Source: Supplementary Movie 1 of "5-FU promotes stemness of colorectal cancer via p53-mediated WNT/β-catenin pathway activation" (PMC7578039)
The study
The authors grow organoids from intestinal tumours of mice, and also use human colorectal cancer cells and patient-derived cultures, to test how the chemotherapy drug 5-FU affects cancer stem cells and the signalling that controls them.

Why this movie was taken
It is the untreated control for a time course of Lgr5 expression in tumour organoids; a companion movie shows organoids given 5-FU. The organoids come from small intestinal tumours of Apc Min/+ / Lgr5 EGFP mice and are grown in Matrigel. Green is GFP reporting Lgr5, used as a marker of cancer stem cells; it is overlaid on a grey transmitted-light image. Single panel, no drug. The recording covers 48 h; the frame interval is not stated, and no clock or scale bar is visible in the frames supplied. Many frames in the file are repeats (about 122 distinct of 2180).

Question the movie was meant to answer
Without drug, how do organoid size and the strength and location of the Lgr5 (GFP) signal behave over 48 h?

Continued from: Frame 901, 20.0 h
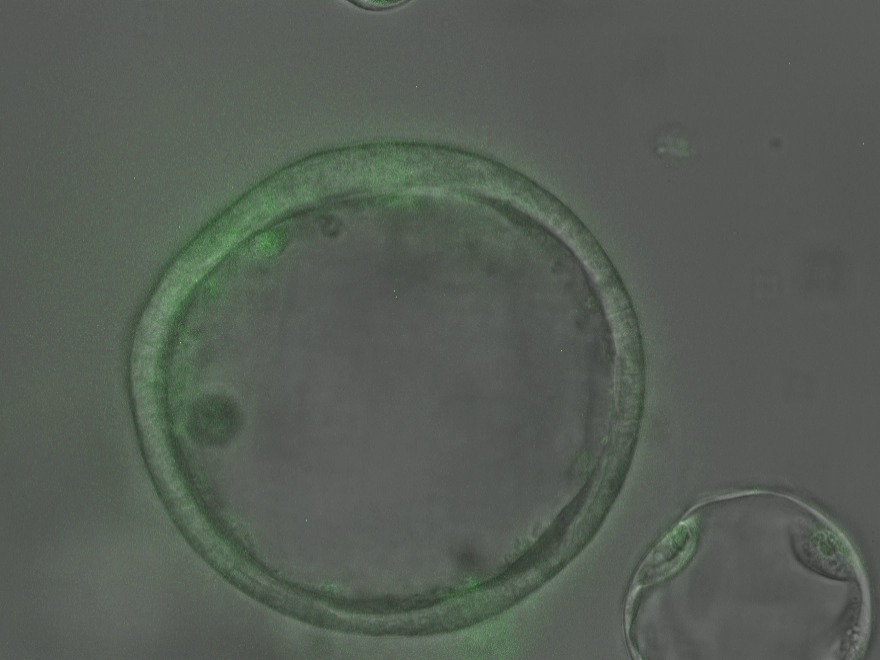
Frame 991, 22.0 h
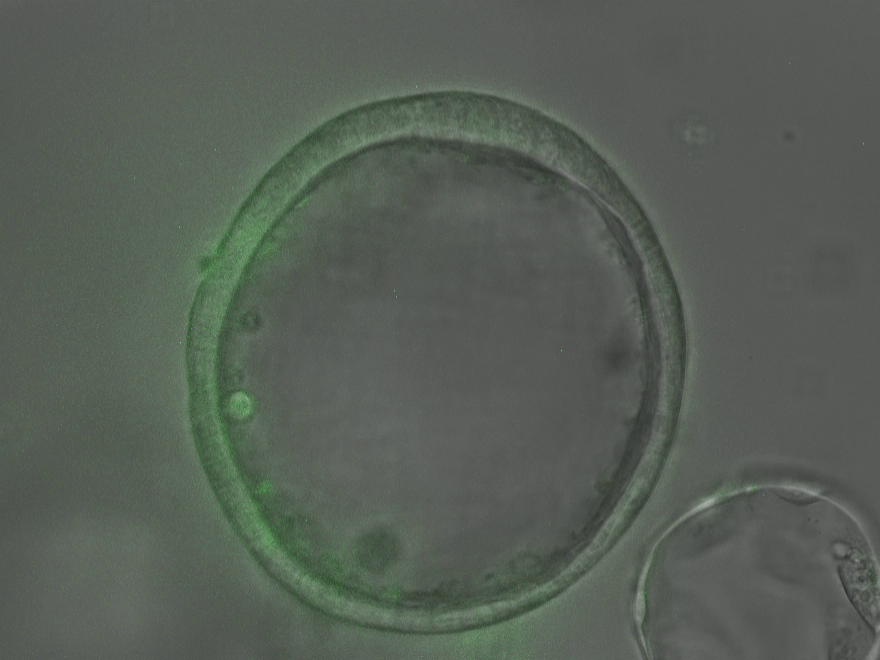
The epithelium keeps rotating as one sheet: three luminal bodies spread around the cyst, including the large dark one, each advance 60–66°, or 30–37° per hour, slightly slower than before. Because the dark body now keeps pace, my suggestion that it floats loosely in lumen fluid looks less likely; it is probably attached.

The Lgr5-bright wall is carried on, but another thick arc of tall cells now follows it with much weaker GFP. Tall cells are therefore not necessarily Lgr5-high, although the GFP haze is uneven across the field.

The cyst changes from slightly wide to about 8% longer than wide, with a bend at the thick arc's edge near 21.3 h, again suggesting regional stiffness. Mean diameter rises about 4%, probably modest growth, and the cyst shifts farther than gel particles, perhaps by crawling traction.

The granular GFP-positive body becomes a compact, bright sphere beside the apical surface, probably a shed cell rounding up or coming into focus, not Lgr5 induction.

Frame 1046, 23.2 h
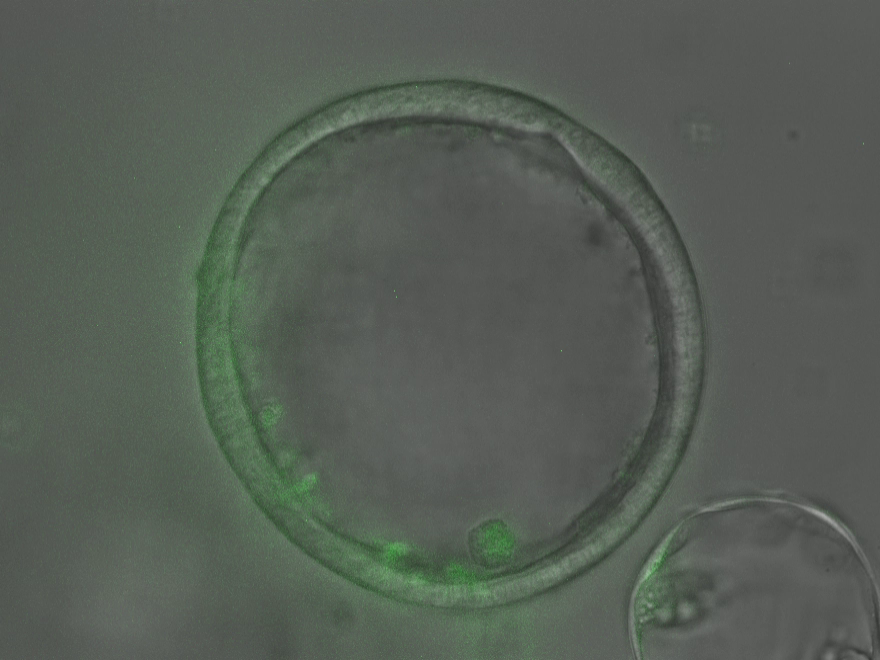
The epithelium keeps turning as one sheet in the same direction, but more slowly: luminal bodies around the cyst each advance about 30–38°, or 25–32° per hour. The collective crawling that probably drives it has now slowed for two intervals running, perhaps because traction or cell coordination is weakening. The Lgr5-bright wall patch moves about 20–30° with the sheet, so it still behaves as a persistent group of cells.

The cyst rounds up (about 9% longer than wide to 5%) with no change in mean diameter, so its shape relaxes without measurable growth. The wall bends at the thick arc's edge but stays closed.

The large dark luminal body sharpens into a multicellular-sized ball with a granular GFP-positive core, supporting a shed-cell clump. Its signal rises as it focuses, while the compact sphere dims and blurs, so neither shows changing Lgr5 expression.

In the neighbour, what looks like one GFP-positive bulge travels along the wall in the same sense, at roughly 110° per hour, the most direct support yet for its faster rotation.

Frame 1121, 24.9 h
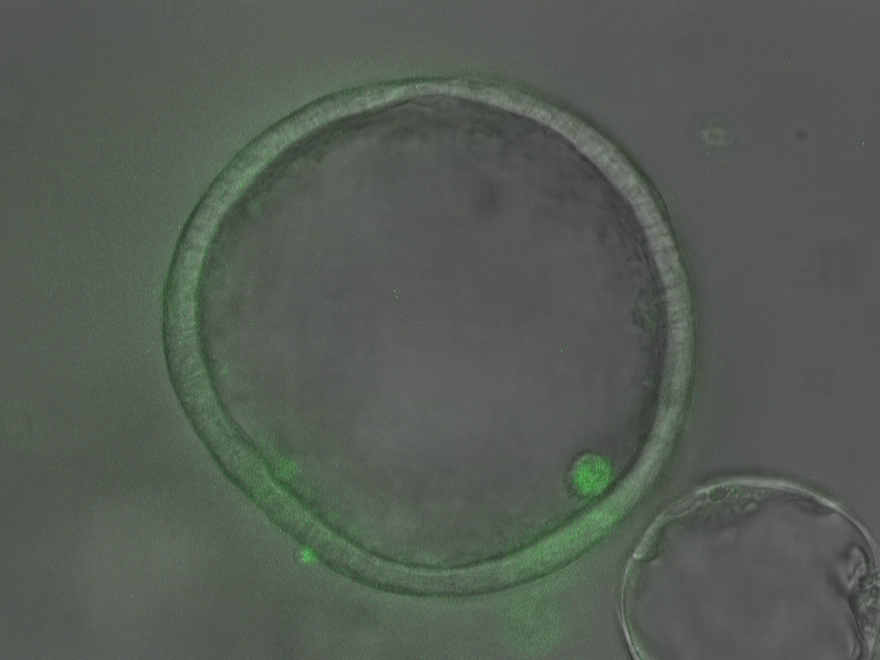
The epithelium keeps turning as one sheet, but its collective crawling is probably weakening further. The large luminal ball, the Lgr5-bright wall beneath it and the bend on the opposite side each advance about 30–37° in 1.7 h, roughly 18–22° per hour, the third slower interval in a row.

Lgr5-GFP now appears within the columnar cells of one arc rather than mainly in the luminal bodies, and this patch moves with the wall, which is stronger evidence for a lasting Lgr5-high group. The ball looks brighter and more evenly labelled as it sharpens, while the other bodies blur away, so focus probably explains both. A new spot at the basal edge barely moves and is probably debris.

The cyst shifts from slightly tall to slightly wide, with only about 2% more mean diameter, so the closed wall is reshaping more clearly than growing. In the neighbour, a cell cluster travels the same way at roughly 75–80° per hour, slower than estimated earlier but still much faster than here.

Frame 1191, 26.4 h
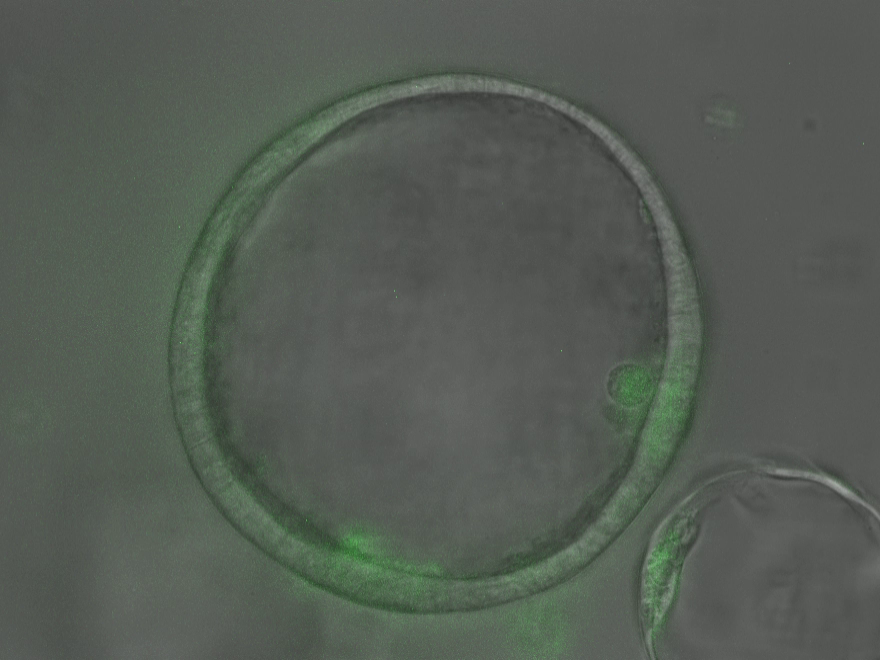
The epithelium still turns as one sheet in the same direction, and its slowing appears to have levelled off. The large luminal ball and a GFP-positive luminal streak elsewhere on the cyst each advance about 26-28° in 1.5 h, roughly 17-19° per hour, so collective crawling is probably persisting at lower traction or with weaker coordination.

The Lgr5-bright patch moves with the sheet, roughly keeping pace with the ball, and remains inside columnar cells. It now forms a local thickening between thinner stretches, consistent with taller or more crowded cells there, although the plane could also cut this arc differently. The patch gets no clearly brighter, so the Lgr5-high state appears maintained rather than spreading.

The ball's GFP dims as its outline sharpens and a blurred companion shows beside it, so a shifting focal slice explains this better than Lgr5 loss. Mean diameter gains only about 2%, within error, with the wall closed. In the neighbour, a GFP-positive cell cluster comes into view by 26.4 h where the wall was thin shortly before, fitting its faster rotation.

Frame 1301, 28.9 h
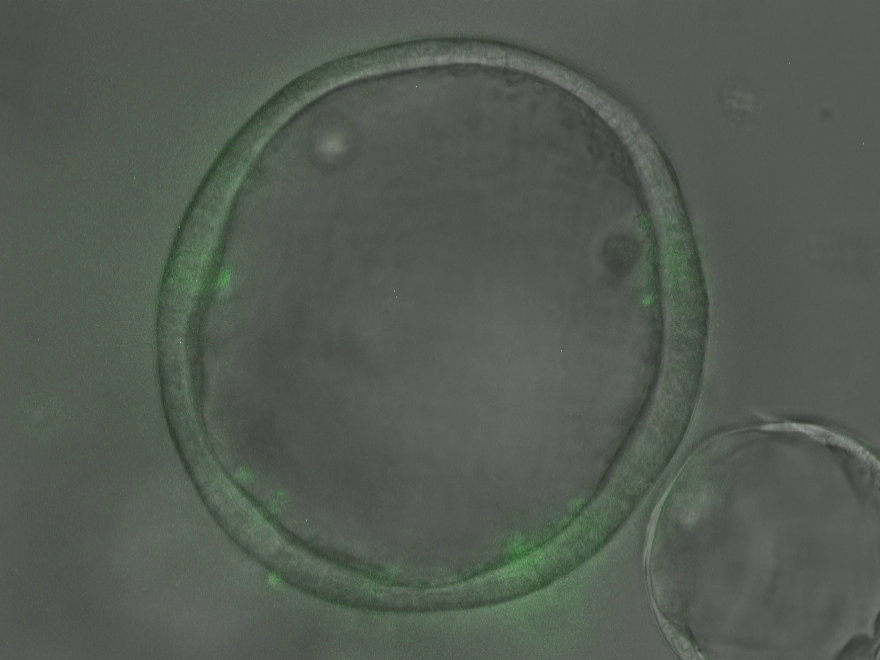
The cyst has resumed measurable growth while its epithelium keeps turning as one sheet. Mean diameter rises gradually by about 5%, roughly 15% in volume for a sphere, and more along one axis than the other. The wall stays closed and does not visibly thin, so fluid filling is probably accompanied by added cell mass, though no divisions are resolved and a shifting cut could contribute.

Luminal bodies around the cyst advance at about 13–19° per hour, slightly slower than before at most, so the probable crawling motor remains weak but steady. The wall straightens beside the neighbouring cyst, now very close, but a similar straight stretch away from it argues against contact as the only cause.

The large ball loses its GFP and turns dark as nearby spots sharpen, again probably a focus change. The Lgr5 patch is carried with the wall but looks weaker and more diffuse, so neither induction nor loss is established. In the neighbour, GFP-positive cells still pass through the plane faster than here.

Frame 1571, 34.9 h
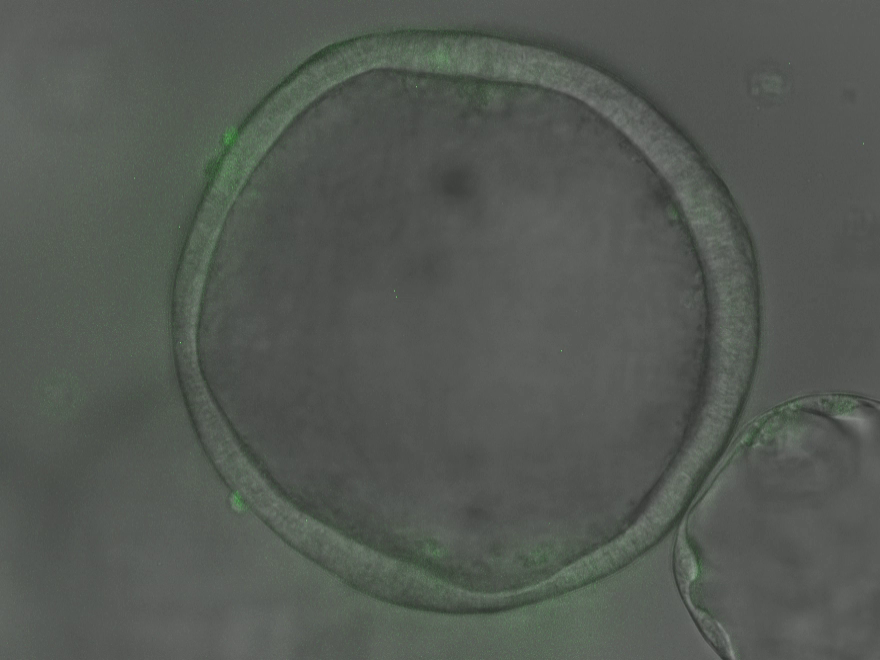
The epithelium keeps rotating as one sheet while its turning runs down: the dark luminal ball, a refractile body across the cyst and the leading Lgr5 patch move at roughly 10–12° per hour at first and only about 5° per hour by the end, averaging near 10°. The ball also blurs and moves inward while the refractile body moves outward, so the rotation axis is probably tilted and carries cells through the plane.

The leading Lgr5 patch, with GFP-positive spots on its luminal face, can be followed through the whole interval as it rides over the cyst, so this group of cells has kept its place in the turning sheet. A trailing patch spreads out and is lost after about 33 h, perhaps carried out of the plane. GFP across the wall, including its brightest arcs, falls by roughly half. Weaker Lgr5 expression, dilution of stable GFP in growing tissue, bleaching or a changed focal slice could all contribute, so loss of the stem-like state is not established. The tallest cells now carry little GFP, again separating height from Lgr5.

Growth continues gradually, about 4% in mean diameter (roughly 13% in volume for a sphere), with the wall closed and no general thinning. The cyst elongates until about 32 h, then rounds up. By about 33 h it appears to touch the neighbour, whose thinner wall deforms there. GFP spots at the basal edge do not orbit, so they are probably debris.

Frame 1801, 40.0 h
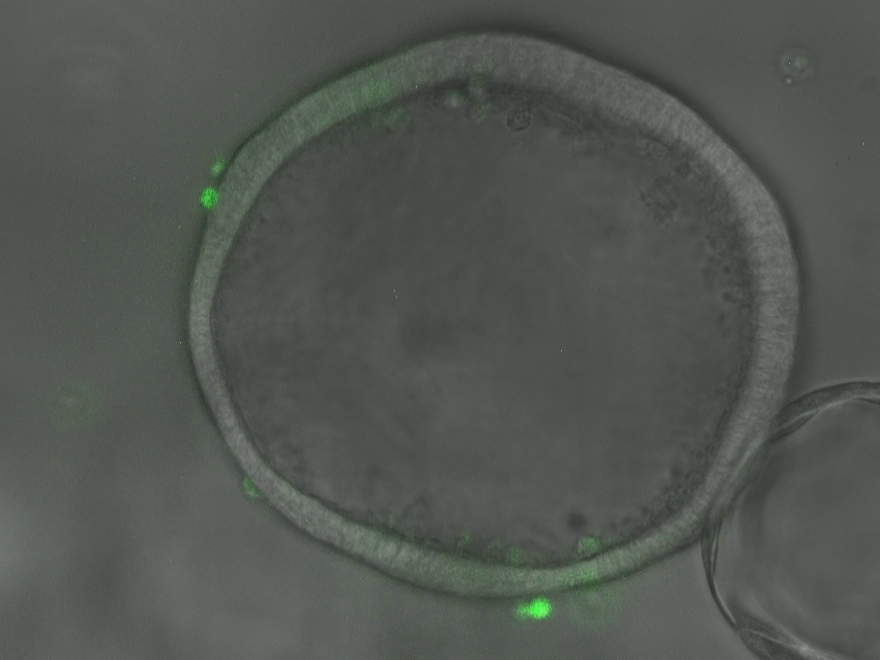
The epithelium's rotation has nearly stalled. A dark luminal body and a diffuse Lgr5-GFP arc on opposite sides of the cyst each advance only about 20–25° in 5 h, roughly 4–5° per hour, most of it in the first half. Neighbour contact may add drag, but slowing began well before they touched, so weaker traction or coordination is a likelier main cause. The luminal ball keeps moving inward and fades, again fitting a tilted axis.

Net growth also pauses: mean diameter stays within about 1% as the cyst goes from round to about 8% wider than tall. The wall remains closed and visibly columnar. Its flattened contact with the neighbour persists, so pressing could help shape it.

Lgr5-GFP persists faintly in columnar cells of two separate arcs. The arc away from the neighbour is the leading patch, carried there by the earlier turning, so it has outlasted the rotation itself. Signal averaged over the wall keeps falling while the patches become easier to tell from the rest; haze from tissue outside the plane falls too, so part of this may be optical. The brightest signals now lie outside the basal surface. These spots sharpen or emerge from haze and do not orbit with the wall, so they are probably debris or dead cells entering focus, not expanding stem cells. More rounded bodies line the apical face, though focus could reveal them.

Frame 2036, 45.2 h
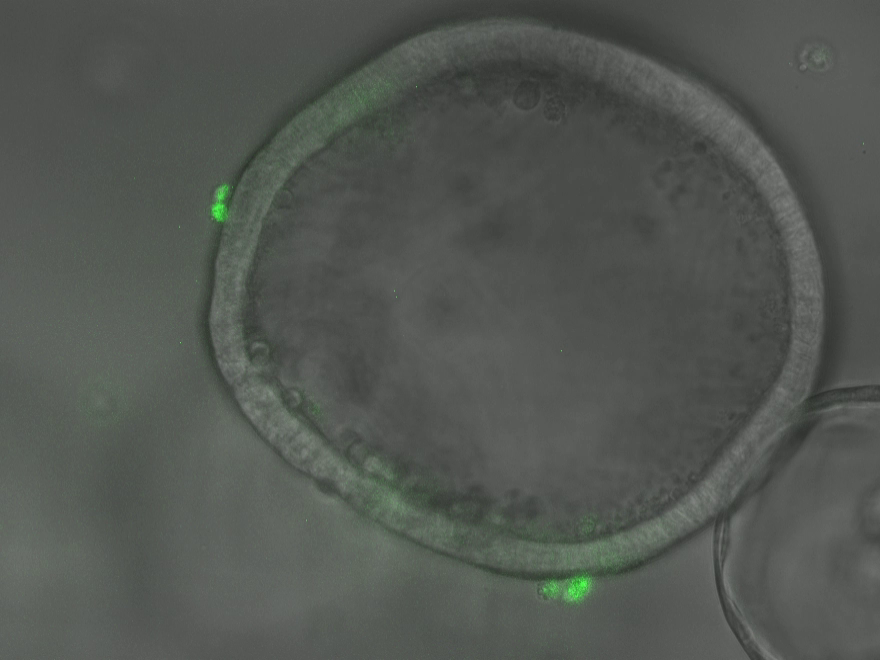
The epithelium has now almost stopped rotating: luminal bodies at different points on the apical face shift only a few degrees relative to the cyst, at most about 1–3° per hour. Collective crawling has probably lost its traction or shared direction. Net growth also stays paused. Mean diameter stays within about 2% of its 40 h value, the wall is closed, and the flattened contact with the neighbour persists.

With so little turning, the thinning wall near the neighbour and the thickening on the opposite lower side cannot be cells simply carried around. The columnar cells may be changing height, or tilt may bring other cells into the plane.

Lgr5-GFP remains in the same two arcs; the lower patch looks more compact, without clear induction. More rounded bodies line the apical face there from 43.5 h, either newly shed or entering focus. A round, sharply rimmed profile lies within the columnar wall from 42.0 to 42.8 h, keeping its place among its neighbours, and is indistinct by 43.2 h. Its lifetime of about an hour fits a cell rounding up for mitosis, but a dying cell or a vacuole would look similar, and no split into two daughters is resolved. The basal bright spots resolve into doublets; one is granular, favouring dead cells over growing stem cells.

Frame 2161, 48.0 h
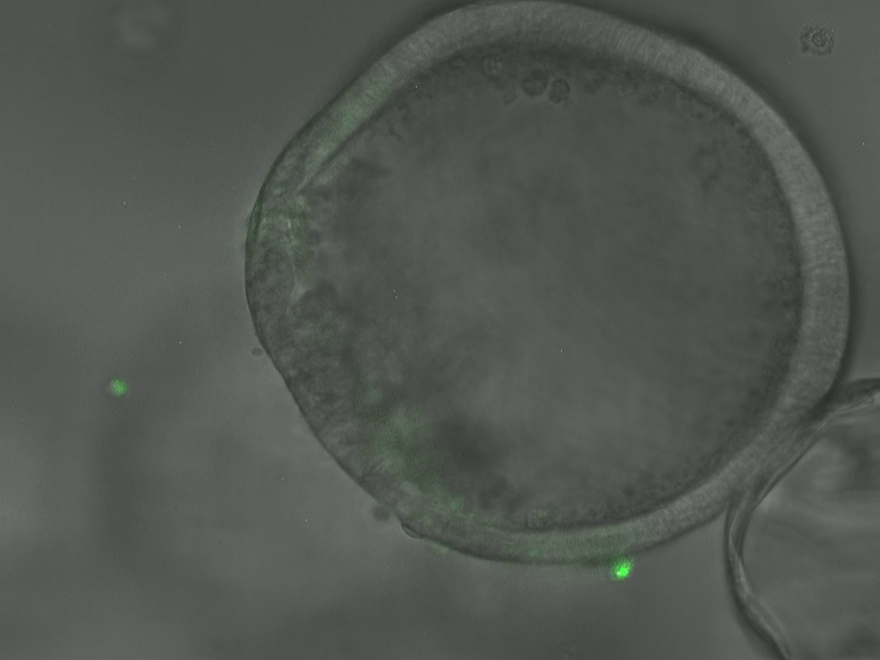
The epithelium has effectively stopped rotating: apical bodies beside the lower Lgr5 patch keep their places along the wall up to about 47.2 h, so the collective crawling is probably exhausted or has lost its direction. Mean diameter shows no clear growth, staying within about 2%, while the cyst becomes slightly rounder.

The wall away from the neighbour changes most. By 46.2 h it is broadening, its apical edge blurs and rounded bodies crowd its luminal face, while the whole cyst shifts slightly toward the neighbour. The columnar cells could be folding or piling up, but a tilted wall cut obliquely explains it as well. At 47.6 h the wall broadens abruptly just as an outside particle sharpens and GFP drops across the whole field, so that last step is largely a change of focus and acquisition, not collapse and not loss of Lgr5. The neighbour's wall is now wavy at the contact, consistent with compression or lost inflation.

Lgr5-GFP, dimmer after that step, is still present in the same two arcs, and the lower one's spread inward fits the oblique cut. One basal doublet goes out of focus from about 45.6 h and is lost at 47.6 h, while the other shrinks to a single spot. Without drug, the cyst grew and then plateaued, keeping patchy Lgr5 without clear induction.

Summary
This tumour organoid is a closed epithelial cyst, presumably kept Wnt-high by Apc loss, that grows by filling its lumen and probably by dividing. Mean diameter rose by about two-thirds, from 0 h to a plateau near 35 h. Part of the step at 11.2 h may come from a refocus. The wall stayed closed and generally did not thin; much of it looks thicker at 48 h, so fluid pressure alone cannot explain the growth, although no divisions were resolved (one rounded cell at 42.0–42.8 h is a candidate) and oblique cuts exaggerate thickness. The epithelium also rotated as one sheet in one sense, probably by collective crawling on basement membrane, and it was already turning in the first hours. Its speed was about 110–135° per hour until 8 h, dropped abruptly to about 50–60°, then declined gradually: 35–45° at 13–19 h, about 30° at 20–22 h, 15–20° at 25–28 h, about 10° at 29–33 h and almost none after 40 h. Lgr5-GFP stayed patchy and travelled with the wall, as expected of lasting groups of cells. Rounded bodies, probably shed cells, collected along the apical face. By 48 h the cyst was pressed against its neighbour, with one side broadened or obliquely cut.

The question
Partly answered. Size is the clearer result: the untreated organoid grew mainly during the first 35 h (0, 12.4, 19.2 and 26.4 h), then changed little to 48 h. Lgr5-GFP was still present at 48 h, in patches of the wall rather than uniformly, and these patches moved because the tissue turned. In strength, wall GFP rose with the background to a high at about 13–19 h, then fell gradually: by 40–46 h the brightest arcs were down about threefold and the wall average more, though the display's black cut-off exaggerates the average. The sharp dips at 3, 11.2, 19.2 and 47.6 h are acquisition events; the three later ones have matching dips in the 5-FU movie. The slow fall is less easily dismissed, because the one 5-FU organoid rose until about 24–29 h and then held its GFP, while hardly growing. Weaker expression, dilution by growth, bleaching or a changing optical slice remain possible. One plane of essentially one organoid per condition cannot give an Lgr5-positive fraction or establish a drug effect.

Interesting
First, rotation slowed abruptly at 8 h and then steadily, well before visible neighbour contact, and a smaller neighbour turned faster. Size, matrix stiffening or loss of shared cell polarity could be responsible. Sheet rotation, differing between adjacent organoids, is known in other organoids (PMC7903752, PMC6514079). I am confident of rotation and slowing: the file holds 121 evenly spaced images, about 24 min apart if they span 48 h. Timestamped 3D imaging across sizes, with Rac or Arp2/3 inhibition, would test causes.

Second, one Lgr5-bright patch, or its leading part, kept its place in the sheet from about 8 h, through the 11.2 h refocus, to its resting arc at 40–48 h, suggesting neighbouring cells inherit a stable state. Confidence is fairly good that it is one region, but low about why: the standard Lgr5-GFP knock-in is silenced in patches of tissue (PMC4175542), which would look the same. Lineage tracing with Lgr5 RNA staining would separate these.

Third, GFP-positive rounded bodies sat on the luminal face. Stem-like cells may be shed while retaining stable GFP, or dead cells may autofluoresce. Confidence that they are shed cells is moderate, but low that they are Lgr5 cells. Membrane and caspase-3 reporters with spectral imaging would tell.

